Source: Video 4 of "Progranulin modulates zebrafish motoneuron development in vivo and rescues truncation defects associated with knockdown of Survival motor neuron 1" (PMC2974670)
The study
The authors lower or raise the level of progranulin-A (zfPGRN-A), a secreted growth factor, in zebrafish embryos by injecting antisense morpholinos or mRNA at the 1- to 2-cell stage. They examine the primary motoneurons of the spinal cord and test how the embryos move.

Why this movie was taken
It is part of the behavioural tests, in which embryos are touched and their touch response and avoidance swimming are watched. It shows zfPGRN-A morpholino-injected embryos (10 ng per embryo is the dose given in the methods; which of the two morpholinos was used here is not stated) at 72 hours post fertilization (the main text says 72 h post injection). Companion movies show wild-type embryos at 48 and 72 hpf and morpholino-injected embryos at 48 hpf. Single view of several whole embryos in transmitted light, with no fluorescent marker. No clock or scale bar is visible in the frames supplied; frame interval and scale are not given. Many of the file's frames are duplicates.

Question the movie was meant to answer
How do zfPGRN-A morpholino-injected embryos respond and move when touched at 72 hpf?

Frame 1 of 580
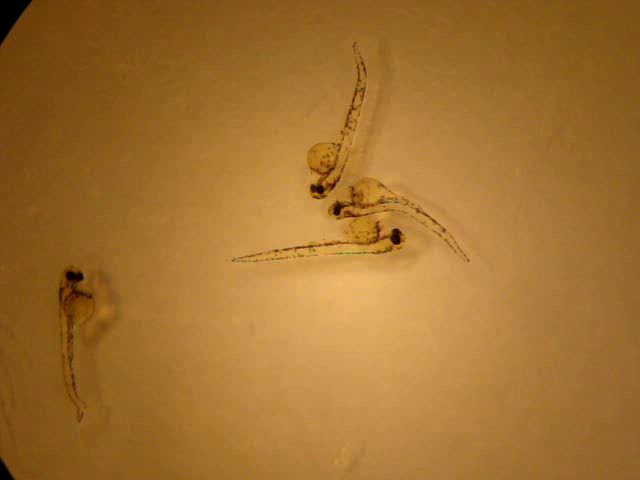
Four zebrafish embryos at 72 hpf lie out of their chorions, with no probe in view, so this is the circuit before its test. Normally, touch excites trigeminal sensory neurons in the head or Rohon-Beard neurons in the trunk. These drive hindbrain reticulospinal cells, including the Mauthner cells, and spinal interneurons, which recruit motoneurons on alternating sides. Axial muscle then makes a fast body bend followed by tail beats that carry the fish away, and wild-type fish of this age usually dart off within a fraction of a second.

The morpholino lowers progranulin-A, a secreted growth factor, and the authors are asking whether motoneurons developing without enough of it can still deliver that command. Touch tests the whole chain, so a weak response alone would not single out the motor axon.

Pigment cells have differentiated in the eyes and along the trunk, so development has progressed well. Yet each embryo still carries a bulky, rounded yolk, one trunk arches and another tail is kinked near its tip. This suggests delay or malformation, from progranulin loss or morpholino toxicity, and could itself hamper swimming. A single frame cannot tell a fixed curve from a held muscle contraction; movement will.

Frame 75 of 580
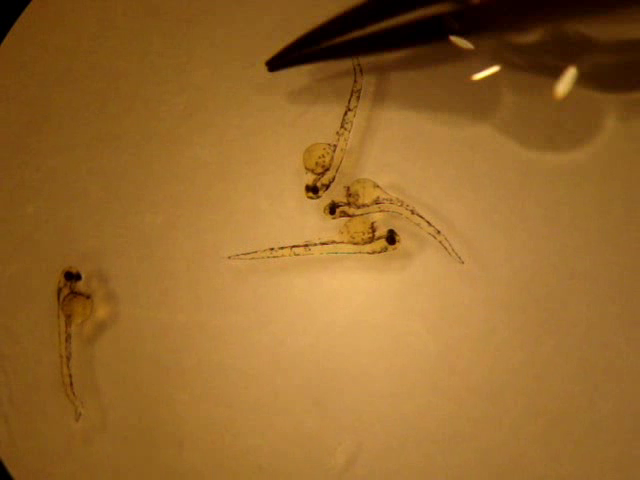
The embryos stay still while forceps are brought in repeatedly, with no body bend, tail beat or escape visible in any of the four. Whether skin was touched is unclear: the forceps pass out of focus above the arched embryo, and now cross over the tail tip of the embryo beside it. So this is not yet a failed touch response. Moving tools also push water, which lateral-line hair cells can detect at this age, but a resting wild-type larva might ignore that too.

The three clustered embryos shift slightly without changing posture. Debris in the dish ends up displaced by about the same amount, so the dish or view mostly moved, and I would not count this as swimming.

The arched trunk and kinked tail hold the same shape throughout. A sustained contraction would probably relax or flicker, so these are more likely fixed curvatures of the body axis, which could limit swimming independently of the motoneurons.

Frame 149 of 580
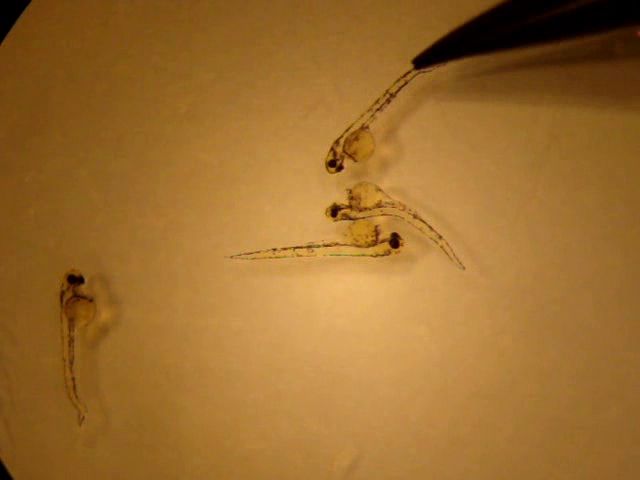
The uppermost embryo answers a tail pinch with a large, probably active body bend, yet it has not got away. First the closed forceps push its tail, its body swings passively around its near-stationary head, and it lies still. It ignores further brushes, and even a tip laid against its tail.

Once the tips close on the tail, the body comes off the floor and the head end swings sideways. Then, while the tips hardly move, the head sweeps back the other way and the trunk folds to a right angle or more. Dragging cannot explain a bend that deepens while the tool holds still. Axial muscle probably contracted strongly, which means that touch neurons in the tail skin (Rohon-Beard cells, perhaps joined by dorsal root ganglion neurons at this age) reached the spinal circuit and some motor drive reached muscle. Twisting of the forceps or sinking of the lifted body could add to it.

The trunk straightens and rolls, with its yolk on the opposite flank, as the tool pulls the tail away, so that part may be passive. The grip prevents departure, and release will be the fairer test. The other three embryos, untouched, keep their postures.

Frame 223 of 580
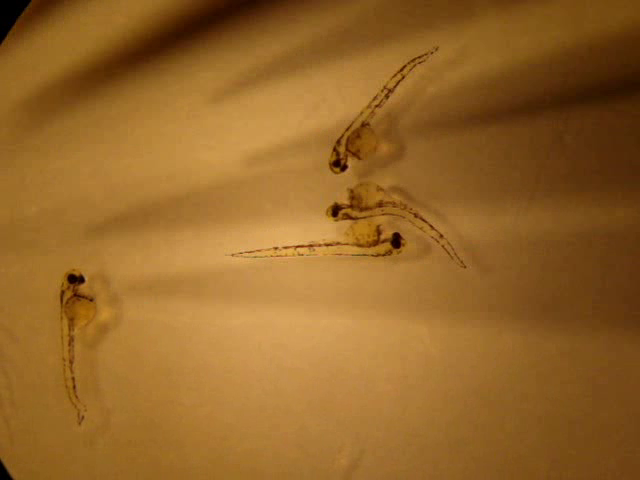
The uppermost embryo is now free of the forceps and still does not swim. It stays where it was released, with only a slight settling of its body and a gentle bend left near the tail tip. As the open forceps leave, an arm passes beside or over its tail end, and that draws no movement either. Restraint therefore no longer explains its failure to leave. A brief twitch could be missed, but a swimming bout would have moved it.

Its release posture does not weaken the case that the bend during the pinch was active: the muscle may contract while the tail is held and then fall silent. What is missing is sustained, propulsive swimming. Weak or unpatterned motoneuron output would fit, but so would poor hindbrain or spinal drive, defective neuromuscular junctions or muscle, injury from the pinch, or general ill health. Complete loss of touch sensing is harder to reconcile with that bend.

The forceps return out of focus over the clustered embryos and, by the end, extend toward the lone embryo with the kinked tail. None of the other three moves. Contact with them is not evident, so their stillness shows only a lack of spontaneous swimming, not a failed touch response.

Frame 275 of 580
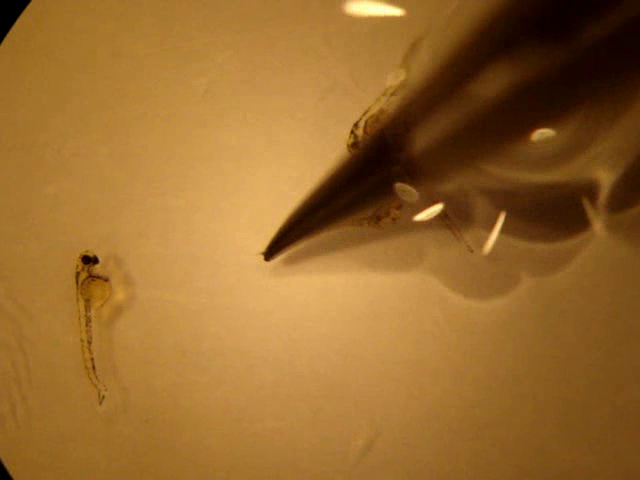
The straight-bodied embryo of the cluster is now getting its tail test, and its trunk bends as it is caught. It lies straight while the open tips bracket its tail, and there is no early withdrawal. As the tips close at the tail tip, the trunk bows into an arc beside the forceps and then disappears behind them, while the tips themselves barely shift. The closing arm could deflect the tail end, but a bend of the whole trunk at that moment is probably an active contraction evoked by the pinch. Closed forceps now hide most of the trunk and head, so its extent cannot be judged, and the grip prevents departure.

Before this, the forceps passed over the lone kinked-tail embryo, which appeared briefly distorted, probably by refraction at the disturbed water surface. It kept its posture afterwards; contact is uncertain. It, the uppermost embryo and nearby debris shift by similar amounts in the same direction, which indicates the dish moved rather than swimming. The uppermost embryo therefore still shows no delayed escape from its earlier pinch.

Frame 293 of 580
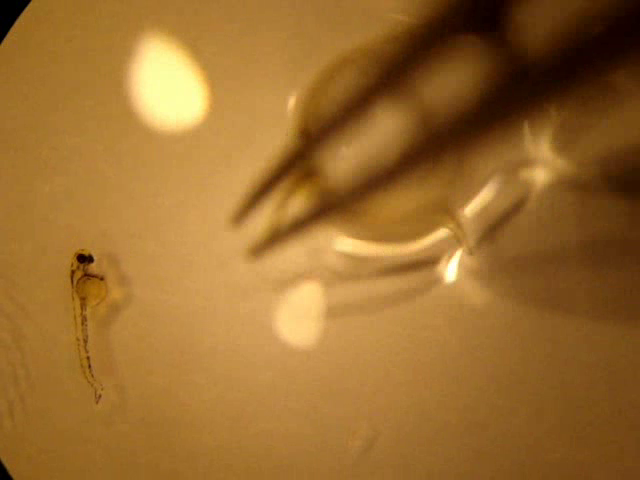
The held embryo makes a large body swing that is very probably active, though it does not get away. While its tail tip is gripped, its trunk lies extended along one side of the forceps. In one step its head then crosses to the opposite side, by more than half a body length, leaving a short bowed piece of tail at the tips. The closed forceps shift only slightly during this swing, so dragging explains it poorly. Axial muscle probably contracted strongly, meaning some touch-evoked motor drive reaches muscle. Twisting of the forceps or elastic recoil could still contribute.

Coming after the bow seen as the tips closed, this makes complete paralysis or complete loss of touch sensing unlikely for this embryo, and it supports an active origin for the uppermost embryo's earlier bend. The head and front trunk then turn further, but the forceps are lifting by then, the water surface is disturbed and the cluster blurs, so that turn is harder to read.

The tips are now open and lifting, but they hide the cluster, so swimming after release cannot be judged. The lone kinked-tail embryo, untouched, keeps still.

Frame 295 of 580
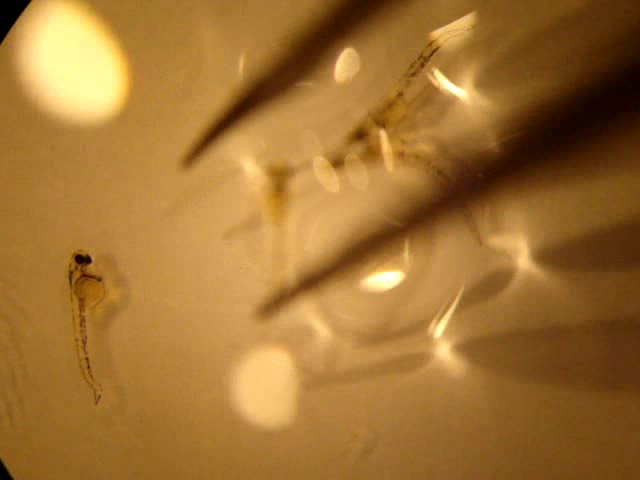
The tested embryo has probably stuck to the forceps, so its own behaviour after release cannot yet be read. The tips have opened wide, and a blurred body hangs with its tail at the lower tip, its two eyes and yolk seen nearly end-on and its tail foreshortened below them. This is probably the pinched embryo, lifted off the floor by its tail. Behind the arms lie its two neighbours: the uppermost embryo, with a fairly straight pigmented trunk, and the arched one, partly hidden.

The disturbed water surface bends and stretches all their images, so the change in apparent shape is not evidence of muscle contraction. The last two frames are nearly identical, perhaps duplicates, so stillness between them says little about whether the motor circuit is silent. The bends during the grip remain the best sign of touch-evoked motor output. Whether they can develop into propulsive tail beats is untested here.

The lone kinked-tail embryo keeps its posture, showing no spontaneous swimming.

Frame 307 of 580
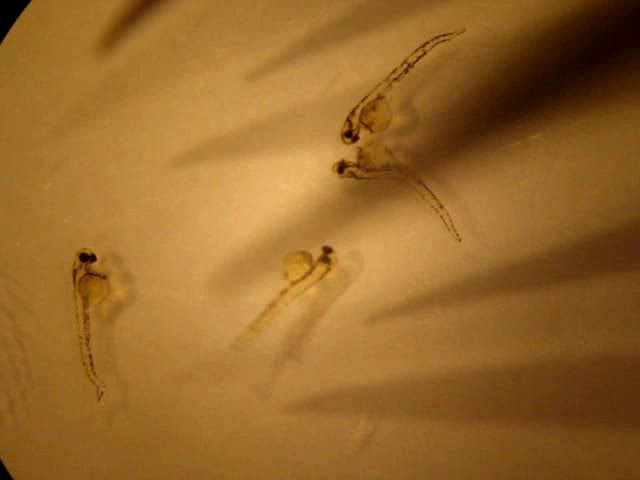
The pinched, straight-bodied embryo is now free and sinking, with no sign of swimming. It first hangs blurred and foreshortened at a forceps tip, moving with it, then separates with its trunk gently curved, tips toward horizontal and comes into better focus, its shadow still well offset because it is above the dish floor. Its new position away from the cluster therefore reflects being carried by the forceps, not an escape. At this age the swim bladder is normally not yet inflated, so a fish that does not beat its tail sinks.

The trunk goes from slightly bent to nearly straight with no alternating bends, although brief twitches could be missed, the moment of detachment falls between two frames, and tilt may exaggerate the change. The muscle drive that probably bent this embryo while it was pinched is thus not carried on as swimming once it is free. The neighbours and the kinked-tail embryo keep their postures, which further supports fixed curvature.

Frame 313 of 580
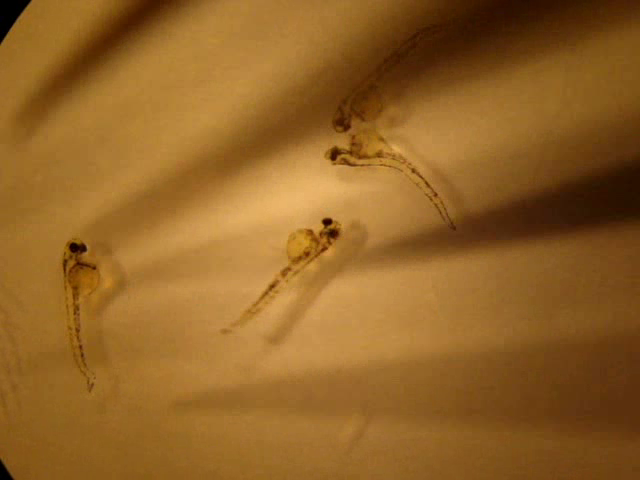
The released embryo finishes most of its sinking without swimming. Its head, yolk and trunk pigment come into focus and its body looks longer as it levels out, while its tail tip stays slightly blurred and is probably still raised above the floor. The trunk remains nearly straight, with no coiling or tail beats. All four fish are displaced together because the dish or view moved. On top of that, the released embryo's head moves forward along its body line by about a tenth of a body length. That fits a tilted body coming down to horizontal, because a swimming bout would bend the tail and carry the fish well away.

So no delayed escape follows this pinch in the frames available, and no swimming is recruited as the body falls. Weak or unsustained motor drive, failing muscle and injury remain possible causes.

Broad dark silhouettes or shadows of the tool sweep over the uppermost and arched embryos without changing their postures. Neither is visibly touched, and visual startle is only emerging at about this age, so this is not a failed touch response.

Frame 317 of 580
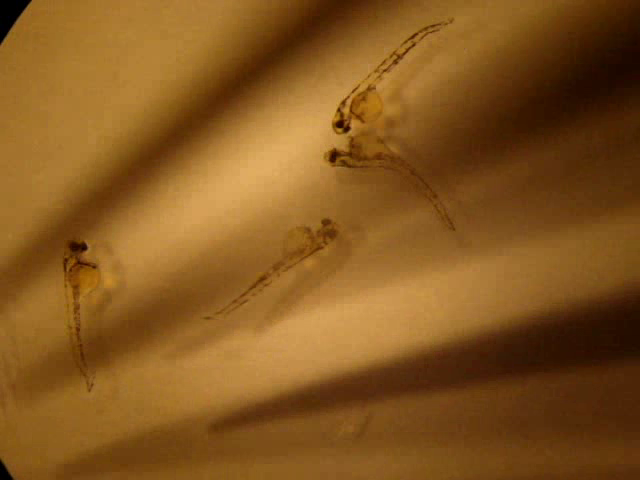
The released embryo finishes settling without using its tail. Its head and yolk stay almost in place while its tail swings a little away from its former line, the tip coming into sharper focus. The other three embryos hold their positions, so this turn belongs to the embryo and not to the dish. Its trunk turns as a nearly straight rod, with no travelling bend, which fits the light tail coming down around the heavier, yolk-bearing front, perhaps nudged by water from the moving forceps. A slow, weak axial contraction cannot be excluded, but it would not be an escape, which would begin with a fast bend.

Its tilted posture says little about motor drive: before the swim bladder inflates, with balance reflexes still maturing, even wild-type fish can lie tilted.

Tool shadows again cross the embryos without any visible response. With no touch evident, this adds nothing about their touch circuits.

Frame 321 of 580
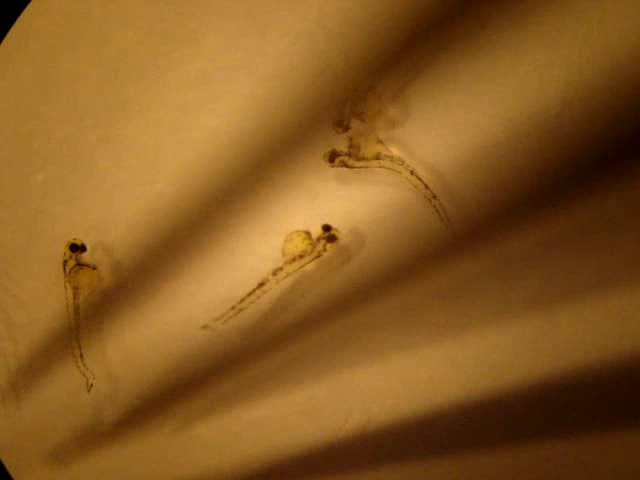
The released embryo still makes no swimming movement. It shifts slightly sideways, a little more at the tail than at the head, while the arched embryo stays in place and the kinked-tail embryo barely moves. Its trunk stays nearly straight, with no fast bend or tail beat, so this looks like the last of its settling or a push from water stirred by the forceps. It is far too small for an escape, although a weak contraction cannot be excluded. Its eyes and yolk look crisper mainly because the tool's shadow has moved off it.

The tool's silhouette now hides most of the uppermost embryo's trunk and tail, so its motor behaviour cannot be judged here. The arched embryo keeps its curve. The kinked-tail embryo's bend near the tip looks slightly sharper, but shifting shade and surface refraction could produce that, and its head and trunk stay put, so I would not call it a twitch. No new touch is evident, so the circuit is not being retested.

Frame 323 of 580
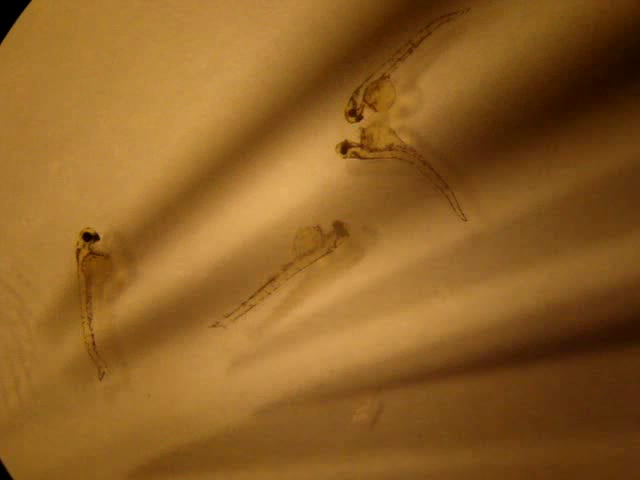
The released embryo still shows no swimming. Most of its displacement is shared by all four fish, so the dish or view moved. Relative to its neighbours it is displaced only slightly, a little more at the tail than at the head, while its trunk stays nearly straight. That fits the end of settling or a push from stirred water better than axial muscle beating the tail. Its tail tip is now sharper, as if closer to the floor. Its eyes have paled and merged under the tool's shadow, so a slight roll cannot be judged.

The uppermost embryo is visible again, lying where it was with its trunk nearly straight and its tail tip gently bent. Its pinch has therefore still led to no delayed escape. The arched embryo keeps its curve. The kinked tail's bend looks milder again, which supports an optical cause for its earlier sharpening rather than a twitch. No fresh contact is evident, so the touch circuit is not being retested.

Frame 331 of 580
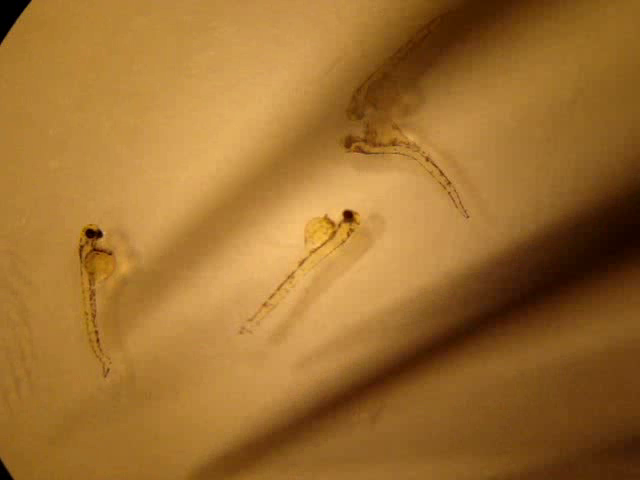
The lone kinked-tail embryo shows no escape as a blurred forceps tip, or its shadow, comes over the end of its tail and withdraws. Its head, trunk and distal bend keep their places throughout. If skin was touched, Rohon-Beard input produced no visible motor output, but the tip is out of focus and contact is not evident. I would not score this as a failed response.

The released embryo turns by a small angle as a nearly straight rod, its tail swinging more than its head, while its neighbours barely move. No travelling bend or departure accompanies this. Its tail's shadow now lies closer to its body, which suggests the tail was still coming down, so my earlier statement that settling had finished was premature. Water pushed by the sweeping forceps probably helped; the tool hid much of the turn, so a weak contraction remains possible.

The arched embryo keeps its curve under the tool's passing shade.

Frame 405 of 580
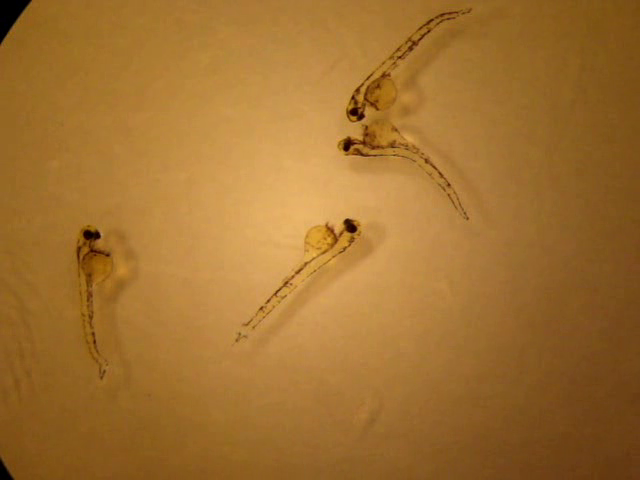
With the forceps gone, all four embryos rest and none swims spontaneously. The two pinched embryos, the uppermost and the released one, still show no delayed escape. Fish of this age are normally quiet unless stimulated, and sustained spontaneous swimming appears only at about 4 to 6 days (PMC4849578), so this pause says little about the touch circuit. It does, however, rule out continued restraint or tool movement as reasons for staying put.

The released embryo rotated slightly as the forceps withdrew, then largely swung back and stayed there. Head and tail moved together with little change in trunk shape, and motion died away once the tool had gone, so stirred water rocking a light body is more likely than axial muscle; a weak contraction remains possible. Its shadow now hugs the body, suggesting that it has finally reached the floor.

The arch, the distal kink and the uppermost embryo's tail bend all persist in still water, supporting fixed curvature over held contraction. The trunks and yolks remain translucent, without the opacity of obvious necrosis, but heartbeat cannot be resolved, so poor health stays open.

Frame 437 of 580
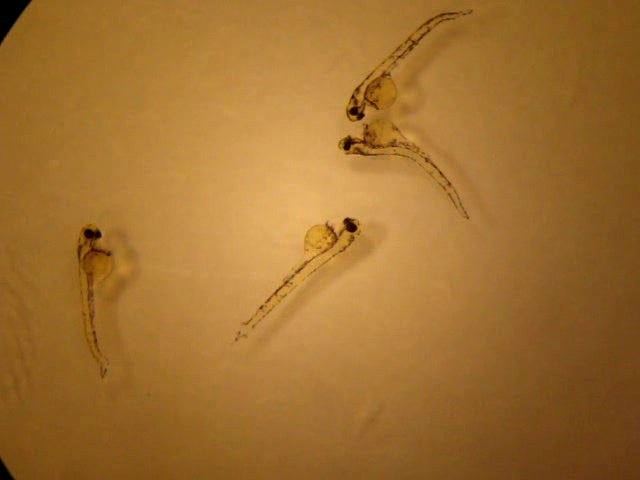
All four embryos stay at rest, and no motor output is visible in any of them. Heads, trunks and tail tips keep their places, and the tiny differences near the kinked tail are too small to call a twitch. The two pinched embryos still show no delayed escape.

The released embryo no longer rocks or drifts now that the water is calm. This strengthens the view that stirred water, not axial muscle, moved it earlier. The arch and the tail bends also hold without flickering, as fixed curvatures of the body axis would.

No tool touches the fish, so sensory input to the spinal circuit is not being tested. This stillness shows only that spontaneous swimming is absent for now. It cannot separate poor motoneuron drive from failed sensing, weak muscle, ill health or ordinary rest. The arched and kinked-tail embryos still lack a clear touch test.

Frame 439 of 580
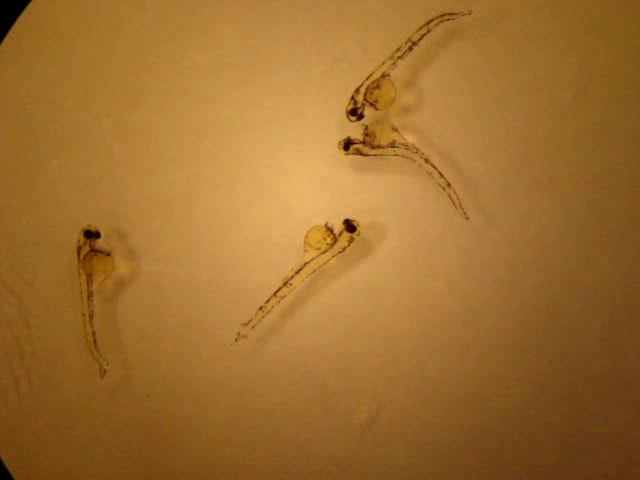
No escape or swimming begins, and no embryo moves on its own. All four fish, and debris beside them, are displaced by the same tiny amount in the same direction, so the dish or view moved. The released embryo's head and tail shift no more than its neighbours do. Its trunk keeps the same nearly straight line, with no C-bend or alternating tail beat, so axial muscle is not visibly producing propulsion.

The uppermost, arched and kinked-tail embryos keep their positions and curvatures. No tool touches any fish, so this adds nothing about touch sensing or motoneuron drive. The fish simply remain at rest, as unstimulated fish of this age mostly do.

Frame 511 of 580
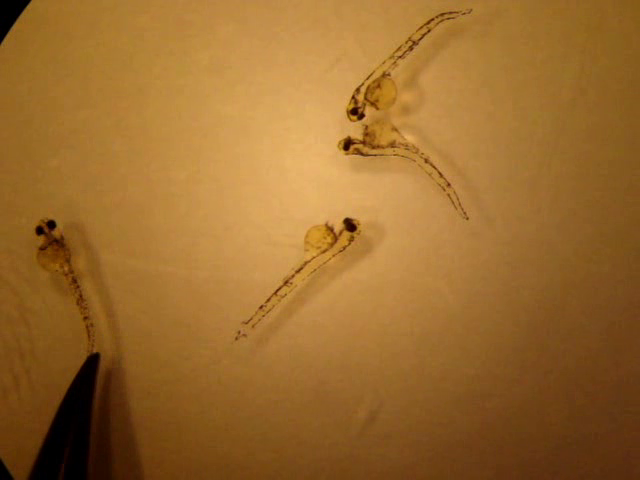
The kinked-tail embryo gets its first unambiguous touch test and thrashes: its body bends strongly from side to side while its tail is held. It lies still as the open tips approach and even while they bracket its tail, so light contact, if it occurred, draws no early withdrawal. Once the tips close on the tail end it rolls so that both eyes show. Its trunk curves to one side, then to the other, then back into a tight C of about 150 degrees that brings the head toward the forceps. The C then relaxes and the trunk straightens.

The tips hardly move during this sequence, so dragging cannot produce it, and a passive body would not reverse its bend. Axial muscle on the two sides must be contracting in turn. This shows that, in this embryo, a strong pinch excites touch neurons, the spinal circuit recruits motoneurons on alternating sides, and neuromuscular junctions and muscle respond. The initial roll may still be passive, from the tail fin being turned on edge by the closing tips.

The grip prevents departure, and the bending has already subsided while the tail is still held. Release will show whether the circuit can turn such bends into swimming. The other three embryos, untouched, essentially keep their places.

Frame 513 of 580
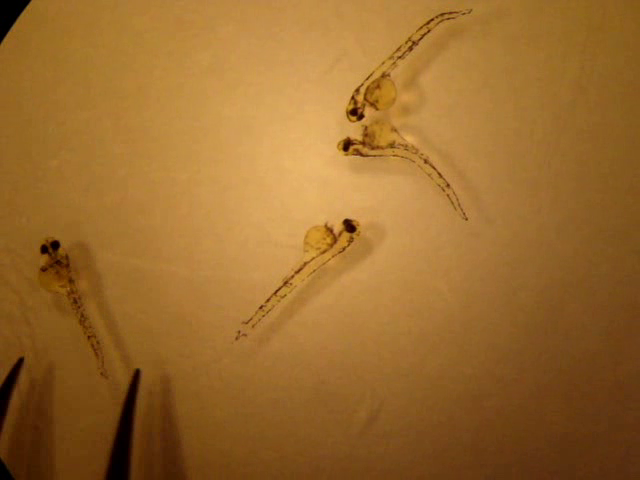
The kinked-tail embryo is now free of the grip and has not escaped, although it thrashed vigorously while held. As the tips open, it shifts tailward, toward the forceps, with head, yolk and tail moving together. Propulsive tail beats would normally drive it headfirst, away from the pinch, so drag from the opening tips or inflowing water explains this better than swimming.

Its trunk had almost straightened before the tips opened and is nearly straight now, so the motor burst had subsided before release and does not restart with freedom. No C-bend or tail beat is visible, but the release falls between two frames, and the last two are probably duplicates, so a delayed response remains possible.

Both eyes still show from above, so the roll has outlasted the grip. The body's offset shadow suggests it is still off the floor, where it could stay tilted passively until it settles. The untouched embryos keep their postures.

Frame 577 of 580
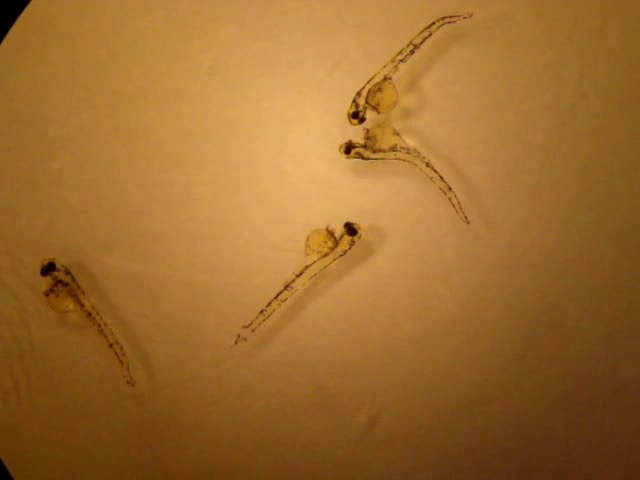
The kinked-tail embryo does not escape after its release. Early in the interval it rolls from both eyes showing to a more side-on pose, with its eyes overlapping and its yolk on one flank, while its tail swings sideways and its head shifts slightly tailward. It then settles and stays put, its shadow closer to the body. Rolling onto the side is what a body with a bulky yolk and no inflated swim bladder would do passively, so this need not involve axial muscle. A brief twitch as the forceps left could have been missed, but not a swimming bout that carried it away.

The distal bend shows again in side view, as expected of a fixed dorsoventral curvature hidden by the roll.

Three embryos have now been pinched at the tail. All bent while held, this one clearly by its own muscle, yet none swam off when freed; the arched one never got a clear touch. So the pathway from skin to muscle works at least under strong stimulation, and what is missing is escape swimming. Weak, fatigable or poorly patterned motoneuron output after progranulin-A knockdown would fit, but so would weak muscle, the curved axis and heavy yolk, pinch injury or morpholino toxicity.

